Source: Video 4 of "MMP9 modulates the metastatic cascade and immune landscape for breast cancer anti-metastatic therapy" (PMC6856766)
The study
The authors use MMTV-PyMT mice, which develop mammary tumours, to study how tumour cells in the circulation colonise the lung, and what the matrix-degrading enzyme MMP9 and SDS3, an antibody against active MMP2/MMP9, do in this process.

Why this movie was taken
It is part of the ex vivo time-lapse imaging of the lung microenvironment. The lung is from an MMTV-PyMT; ACTB-ECFP mouse, 1 week after intravenous injection of VO-PyMT-GFP-Luc tumour cells. Green is given as the GFP tumour cells; the paper does not say what the dimmer green network is. White is far-red 10-kD dextran (taken up by macrophages, also used to show capillaries) and anti-Gr1 antibody (neutrophils and monocytes), in one colour, given about 5 h before imaging. The mouse in the matching figure also got red fluorescent SDS3 24 h before imaging; red is not listed for this movie. Single confocal view, 81 frames; printed clock 0:00:00 to 4:54:40 (about 3.7 min per frame). Scale bar 100 µm.

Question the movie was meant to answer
Where is the white label relative to the green tumour cells, and does this change over time?

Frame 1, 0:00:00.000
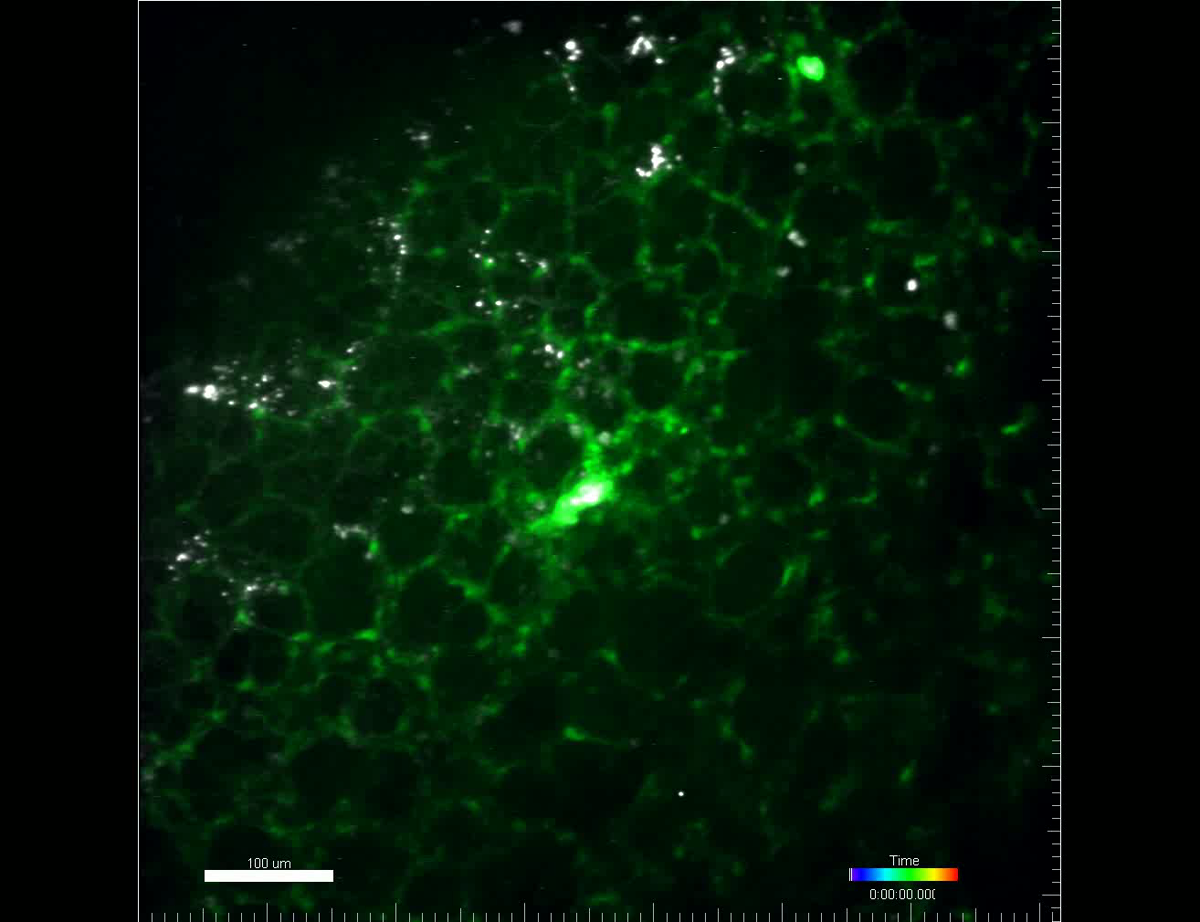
This is living lung kept ex vivo, one week after GFP tumour cells were injected into a vein. Cells arriving this way usually lodge in the capillary bed, the first fine vessels they meet, and only a few survive to grow. The thin alveolar walls, which carry those capillaries, enclose air spaces roughly 40-60 µm wide, seen as dark rounded gaps in the dimmer network; that network's signal may be host ECFP bleeding through or autofluorescence, so it cannot be read as tumour.

One elongated GFP-bright body, about 70 µm long and probably several tumour cells, lies along the alveolar walls, while a compact, oval body of about 20 µm, the size of a single cell, sits apart near the lung edge.

Macrophages take up dextran into endosomes, so the clusters of far-red puncta along alveolar walls are probably macrophages. The smoother, isolated spots of about 10 µm could be Gr1-labelled neutrophils or monocytes, but the shared channel cannot separate them. Such myeloid cells are known sources of MMP9, though enzyme activity is not shown here.

At the start, most labelled cells lie away from tumour. The nearest two rounded cells sit about 40 µm from the large body's bright centre, at the end of dimmer arms that run up from it and could be tumour processes or alveolar wall, so contact with tumour is not certain. The body's far-red core could be real overlap or saturated GFP. The movie will test whether this closeness persists or changes.

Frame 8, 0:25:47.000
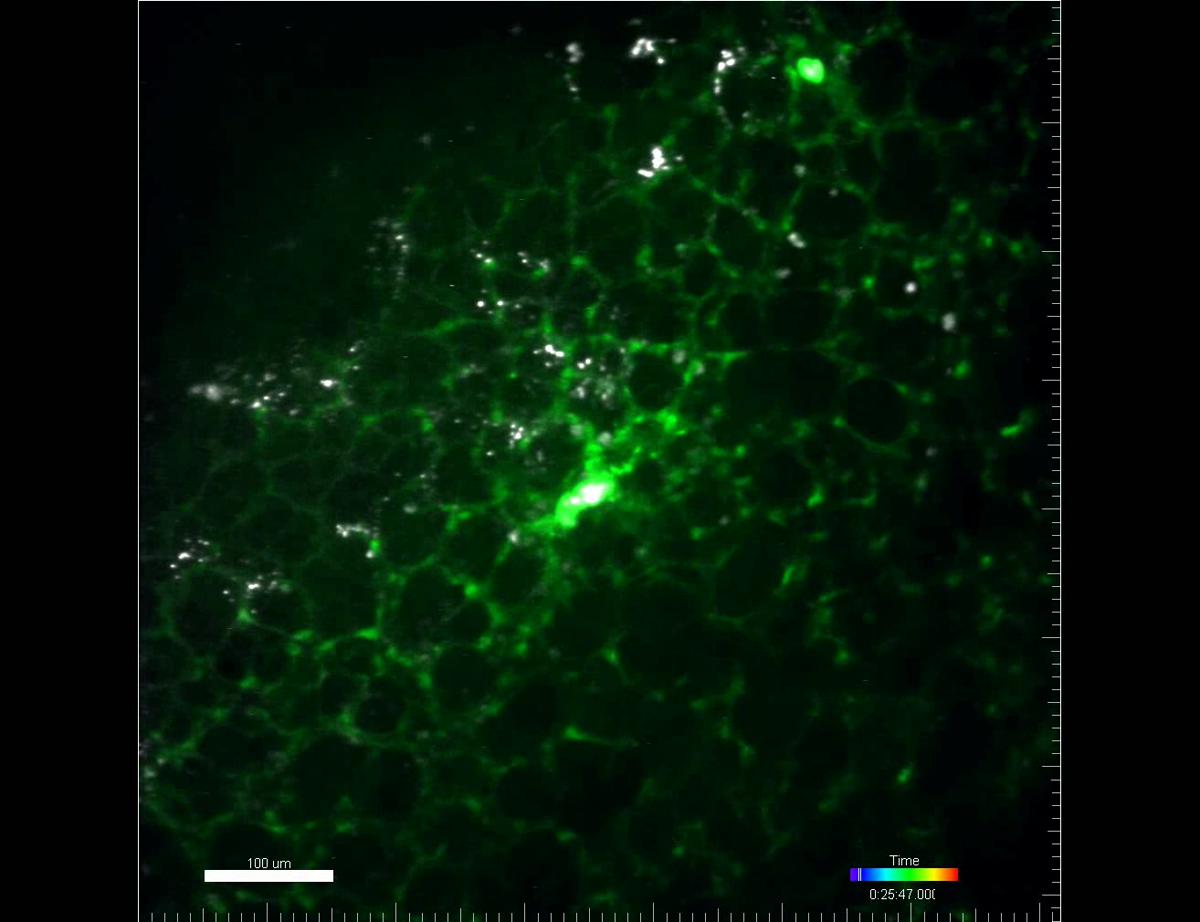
The labelled myeloid cells mostly hold their positions over these 26 minutes, and the tumour cells do not visibly travel. The clusters of dextran puncta along the alveolar walls keep nearly the same arrangement, which fits resident macrophages anchored in the tissue, their endosomes still loaded hours after uptake. The two rounded labelled cells at the upper end of the large GFP body also stay in place, so these contacts outlast a brief encounter, although a single view cannot prove that membranes touch.

Label does become clearer close to the tumour: a group of puncta and rounder spots about 60-100 µm above it brightens gradually, as does a spot by its lower end. No labelled cell can be followed travelling in from farther away. Label at the lung edge fades over the same period, so the tissue has probably settled relative to the focal plane, bringing cells already there into view. Local arrival or further dextran uptake remains possible, but recruitment is not yet shown.

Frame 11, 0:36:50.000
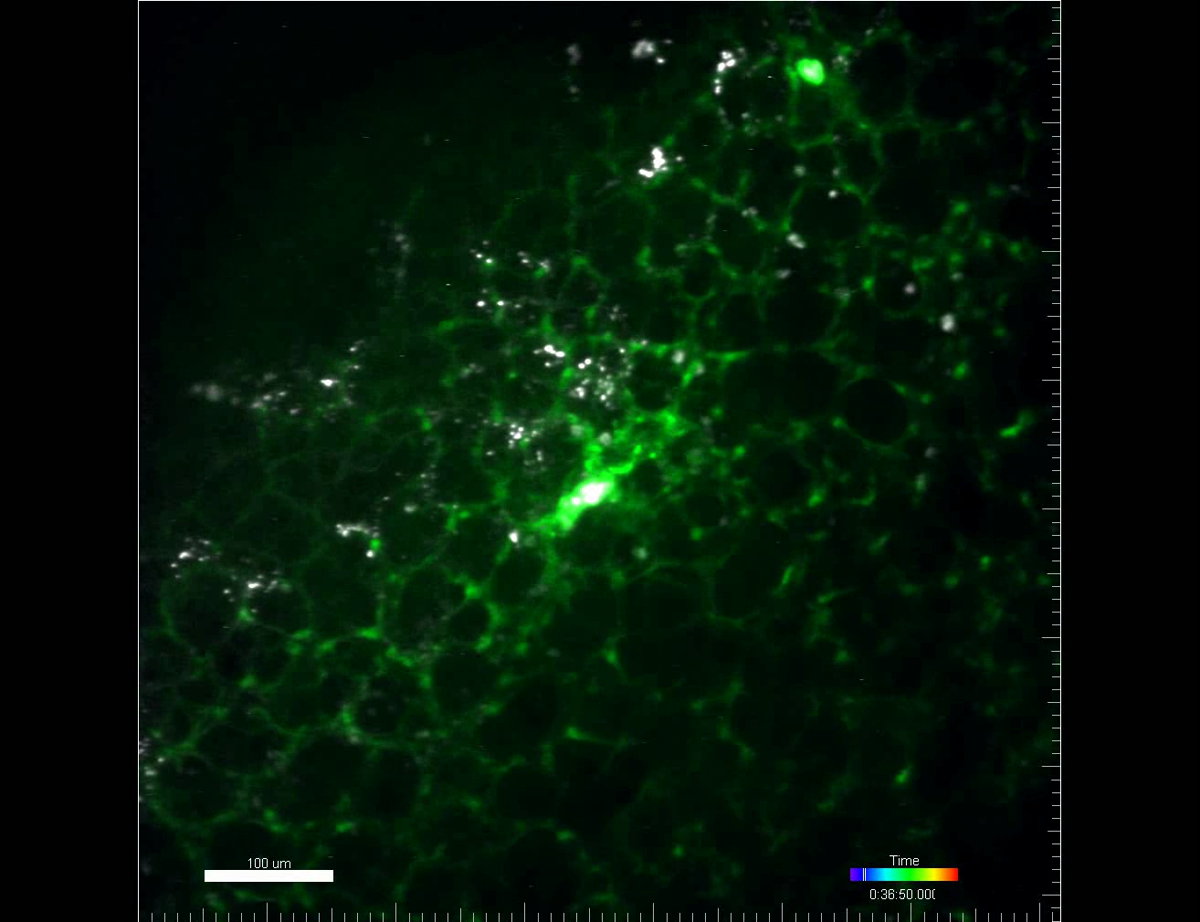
The labelled myeloid cells still show no net movement toward the tumour. What changes is which of them are in focus. About 60-100 µm above the large GFP body, a hazy patch resolves step by step into a tight group of separate puncta without changing place, as expected for dextran-filled endosomes of a macrophage already sitting in the alveolar wall. Over the same minutes, clusters at the lung edge blur and dim, which strengthens the earlier reading that the tissue is settling through the focal plane. Further dextran uptake could add to the brightening, but would not explain the loss at the edge.

The two rounded cells at the upper end of the large tumour body hold their positions, so this close association now spans about 37 minutes. The spot at its lower end brightens in place, and faint puncta become visible beside the compact tumour cell. Neither can be traced to a cell arriving from elsewhere, and both tumour bodies stay put.

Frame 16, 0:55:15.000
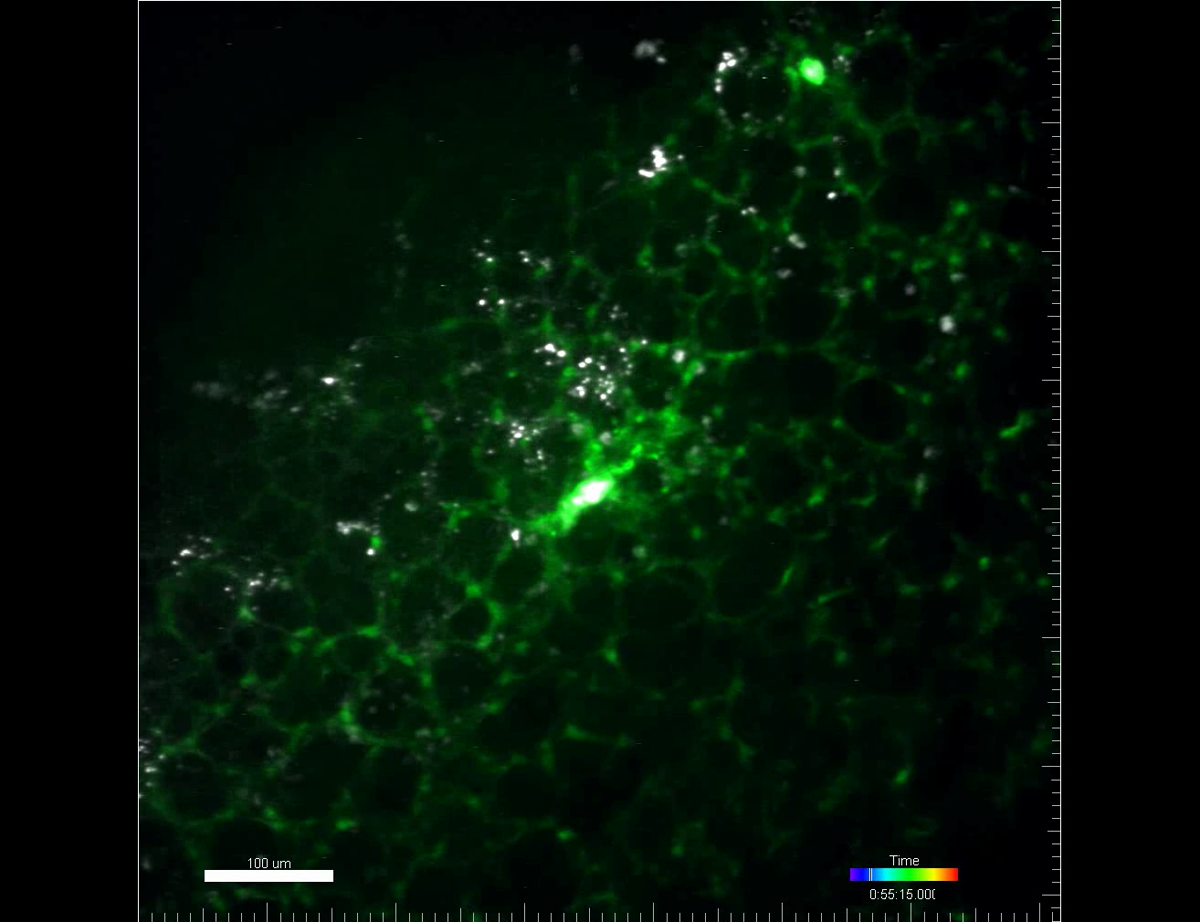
The labelled myeloid cells remain almost stationary for another 18 minutes, so their association with the large tumour body is persistent, now about 55 minutes for the two rounded cells at its upper end. The labelled cell at its lower end also holds its place. Neutrophils migrating through tissue commonly cover several micrometres per minute in other imaging studies, so a crawling one should have shifted by tens of micrometres here. The rounded cells are therefore probably arrested or held in narrow capillaries, or are not neutrophils. An excised lung probably also lacks blood flow, which would limit new arrivals from the circulation.

The macrophage-like group above the tumour keeps its arrangement of dextran puncta, only slightly crisper. Toward the lung edge, dextran label and the alveolar-wall network fade together, while other alveolar outlines emerge below the tumour; this supports continued settling through focus over loss of label from cells. Neither tumour body visibly spreads or migrates.

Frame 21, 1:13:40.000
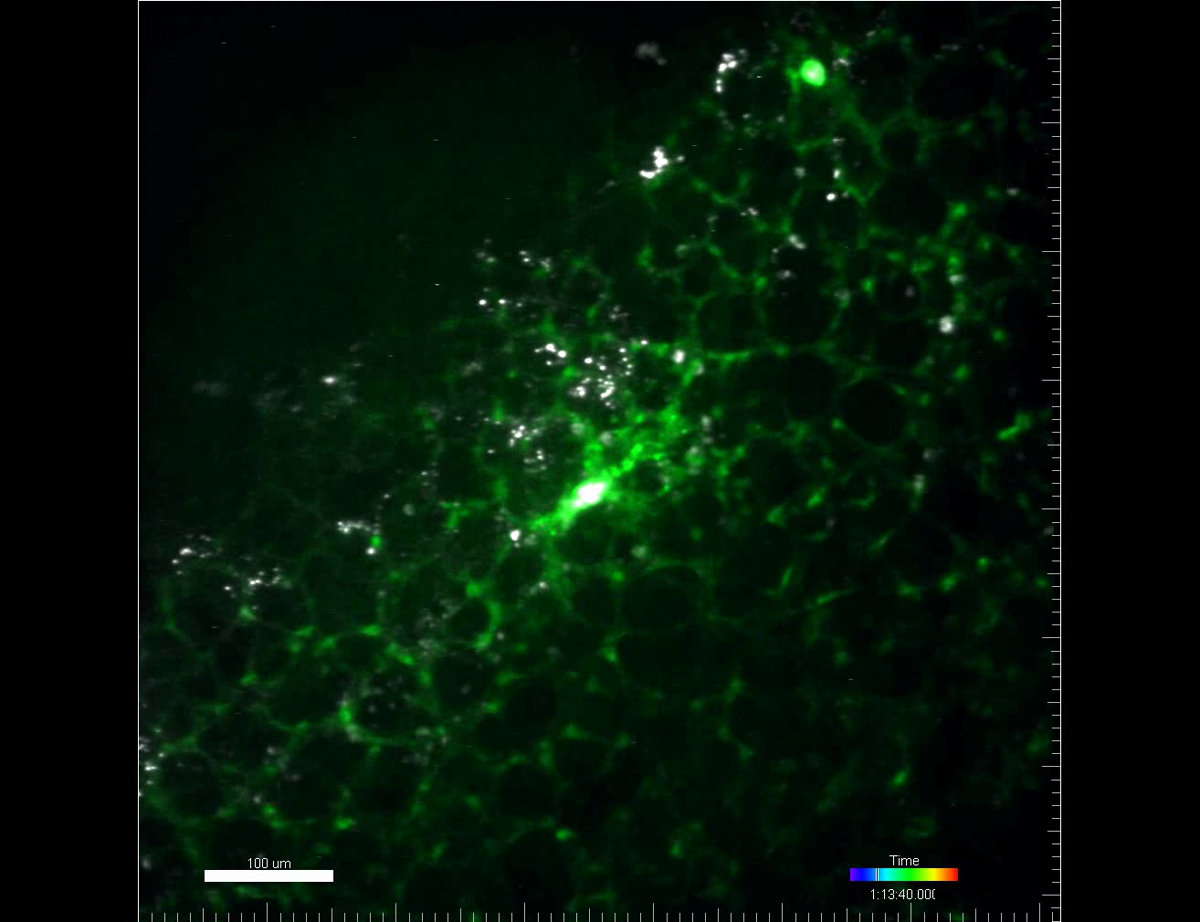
The myeloid cells near the large tumour body still hold their places after 74 minutes, so this labelled population looks resident or arrested, not actively gathering. The two rounded cells at its upper end and the bright one at its lower end have not moved away, and the macrophage-like group above keeps almost the same pattern of dextran puncta.

Something does move beside the compact tumour cell. A small GFP-bright spot appears on the adjoining alveolar wall at about 1:03, about 26 µm from the cell's centre, lies about 6 µm farther away in the next frame and is gone by 1:10. In Video 3, the same recording with SDS3 displayed, it lies inside a rounded SDS3-bearing cell that stays after the spot vanishes. A host cell carrying tumour debris would look like this, but bright host fluorescence could too.

Faint puncta emerge along an alveolar wall about 70 µm below the large body and beside its upper arm, in place and with no visible approach, while label at the lung edge dims further, so deeper cells are probably still coming into focus. The upper arm now resolves into small GFP-bright beads, which could be tumour-cell processes, fragments or signal in the capillary walls. The compact tumour cell stays oval and in place.

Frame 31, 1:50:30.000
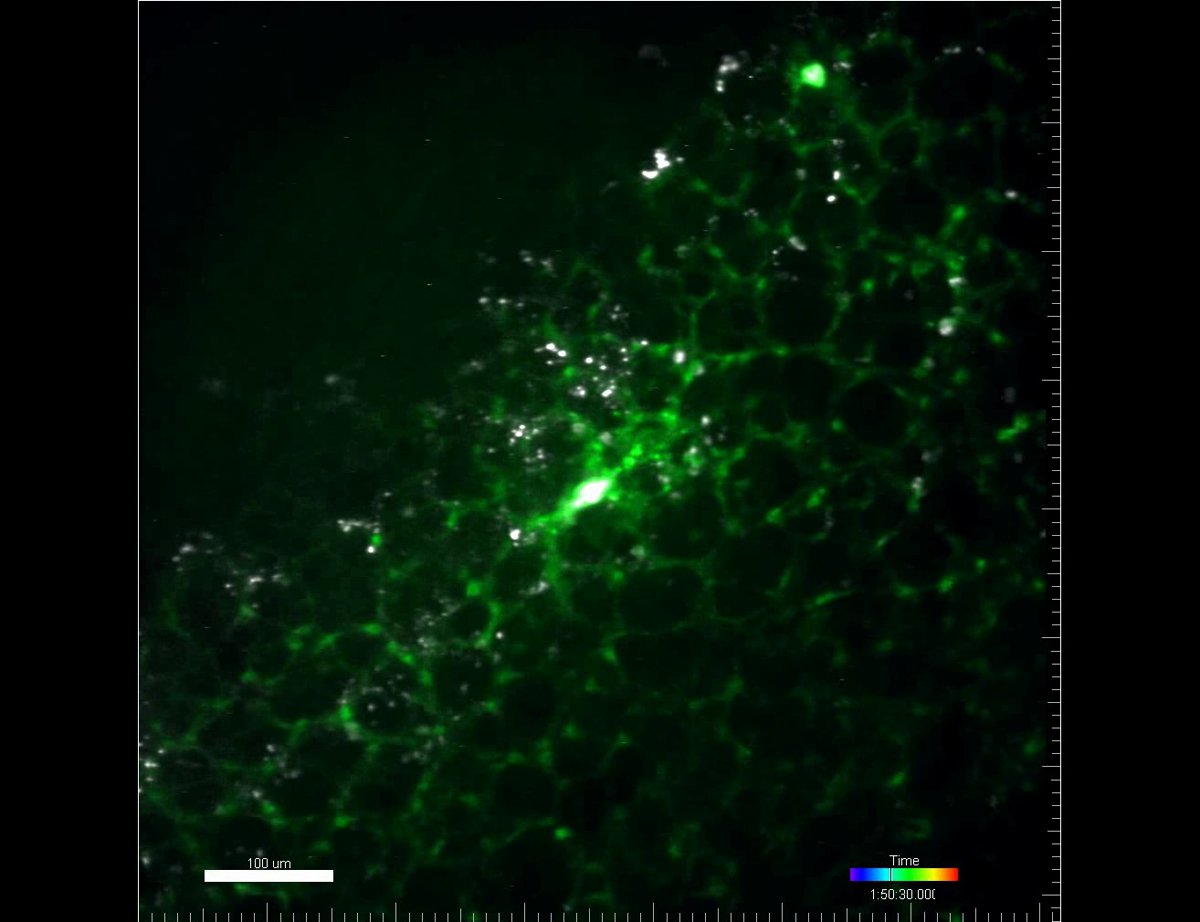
The labelled myeloid cells keep their places around the large tumour body for another 37 minutes, so the association is now stable for almost two hours, with no visible recruitment or departure there. The two rounded cells at its upper end and the bright one at its lower end stay put.

The macrophage-like group above the tumour brightens a little, then dims slightly, while its puncta keep their arrangement. A rise and fall in place fits cells passing through focus better than steady dextran uptake, although bleaching could add to the loss. Bleaching alone would not explain why puncta sharpen beside the tumour's upper arm and around an alveolus below and to the left of the tumour, or why alveolar walls emerge below it, while label at the lung edge nearly disappears.

The compact tumour cell changes from an elongated oval to a more compact, angular outline without moving away. It may be rounding up, or the focal plane may be cutting it at another level. GFP-bright spots appear on the wall beside it at about 1:25 and again at 1:47; the later one is followed in the next frame by a spot about 14 µm farther along, either one spot moving or two appearing in turn. In Video 3 these spots lie within SDS3-bearing cells, so host cells probably move here even while the far-red labelled ones do not.

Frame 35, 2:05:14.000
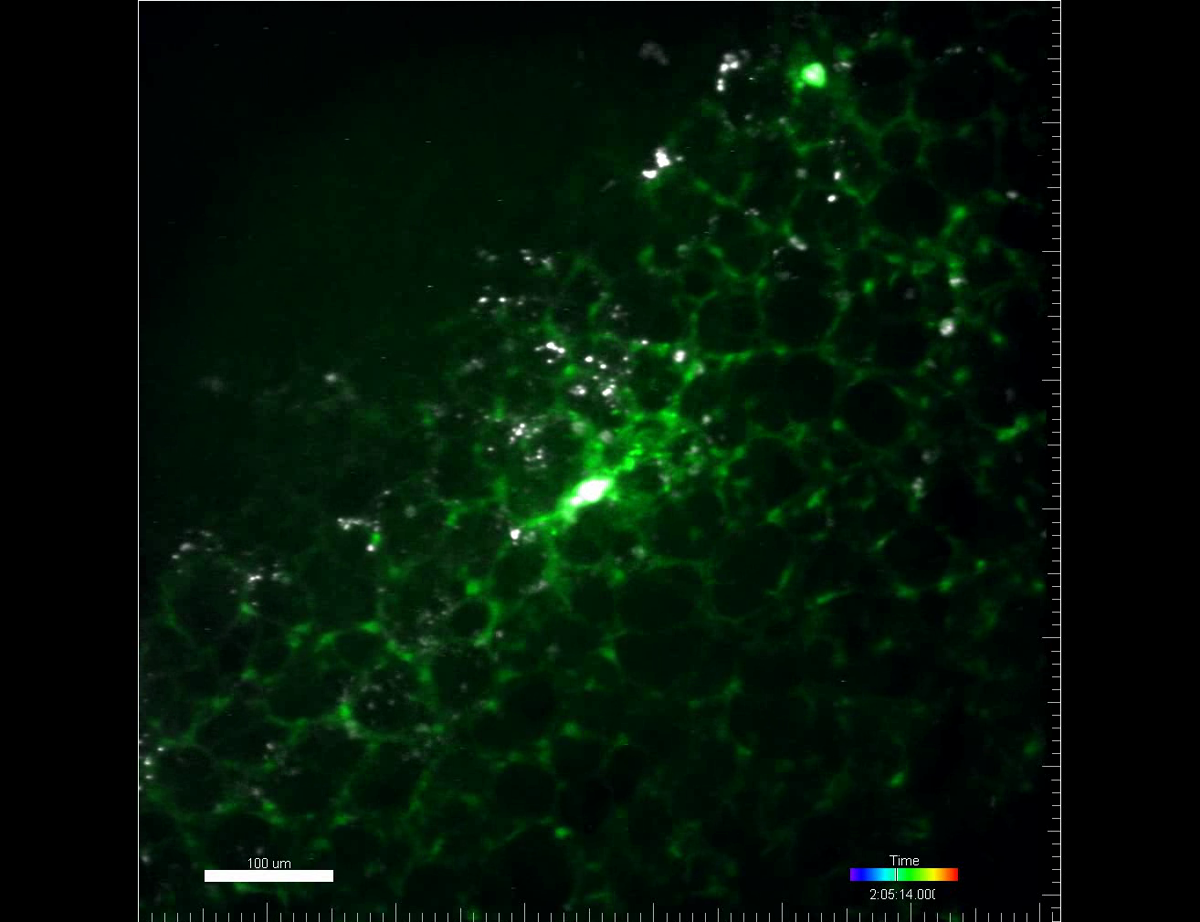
The labelled myeloid cells stay in place for another 15 minutes, so their association with the large tumour body now lasts just over two hours. The two rounded cells at its upper end and the bright one at its lower end remain, and no labelled cell can be followed arriving or leaving.

Most of the visible change comes in the last four minutes and reverses the earlier trend. Dextran puncta toward the lung edge regain brightness, while those beside the tumour's upper arm and along the alveolar walls below it dim together. Opposite changes in different regions, without cell displacement, fit the tissue shifting back through focus, not uptake, loss or migration. The earlier one-way settling is therefore too simple: the tissue can also move back.

The compact tumour cell keeps its angular outline even as its cross-section widens again with the returning focus, which makes a real shape change more likely than before. The GFP-bright spot on the nearby wall holds still from about 1:50 to 2:02 and then fades, and a new bump appears at the tumour cell's own edge in the last frame. It could be a protrusion, a piece pinching off or a structure entering focus.

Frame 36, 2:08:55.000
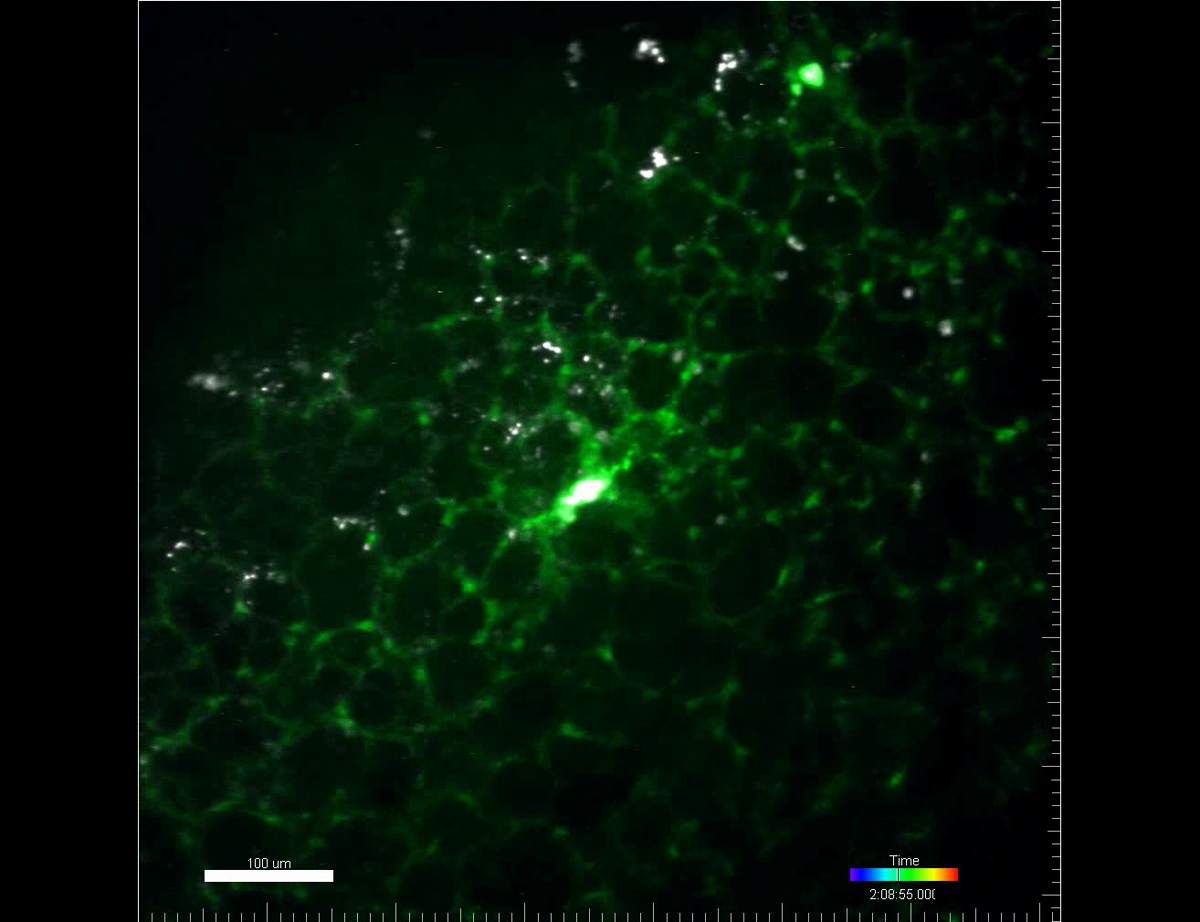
The lung shifts further through focus in this single 3.7-minute step, while the myeloid cells show no directed movement toward or away from the tumour. Along the lung edge, dextran-loaded clusters brighten or reappear together with the alveolar walls around them. Macrophage uptake could brighten the dextran but would not also reveal the tissue network, so these cells were probably there throughout, still holding their dextran after two hours. This weakens bleaching as the main cause of the earlier fading there.

Puncta beside the tumour's upper arm and around the alveoli below it dim or disappear over the same step, so their loss cannot be read as cells leaving. The two rounded cells at the tumour's upper end and the one at its lower end remain in place, though the lower one is much dimmer.

Beside the still angular compact tumour cell, the bump of the previous frame is now a bright GFP bead several micrometres across, with a smaller bead about 10 µm beyond it along the alveolar wall. No such bead lay there at the start of the movie, when the lung edge was also in focus, so focus alone is a weak explanation. A process or fragment from the tumour cell is plausible, but a GFP-bearing host cell arriving beside it would look similar.

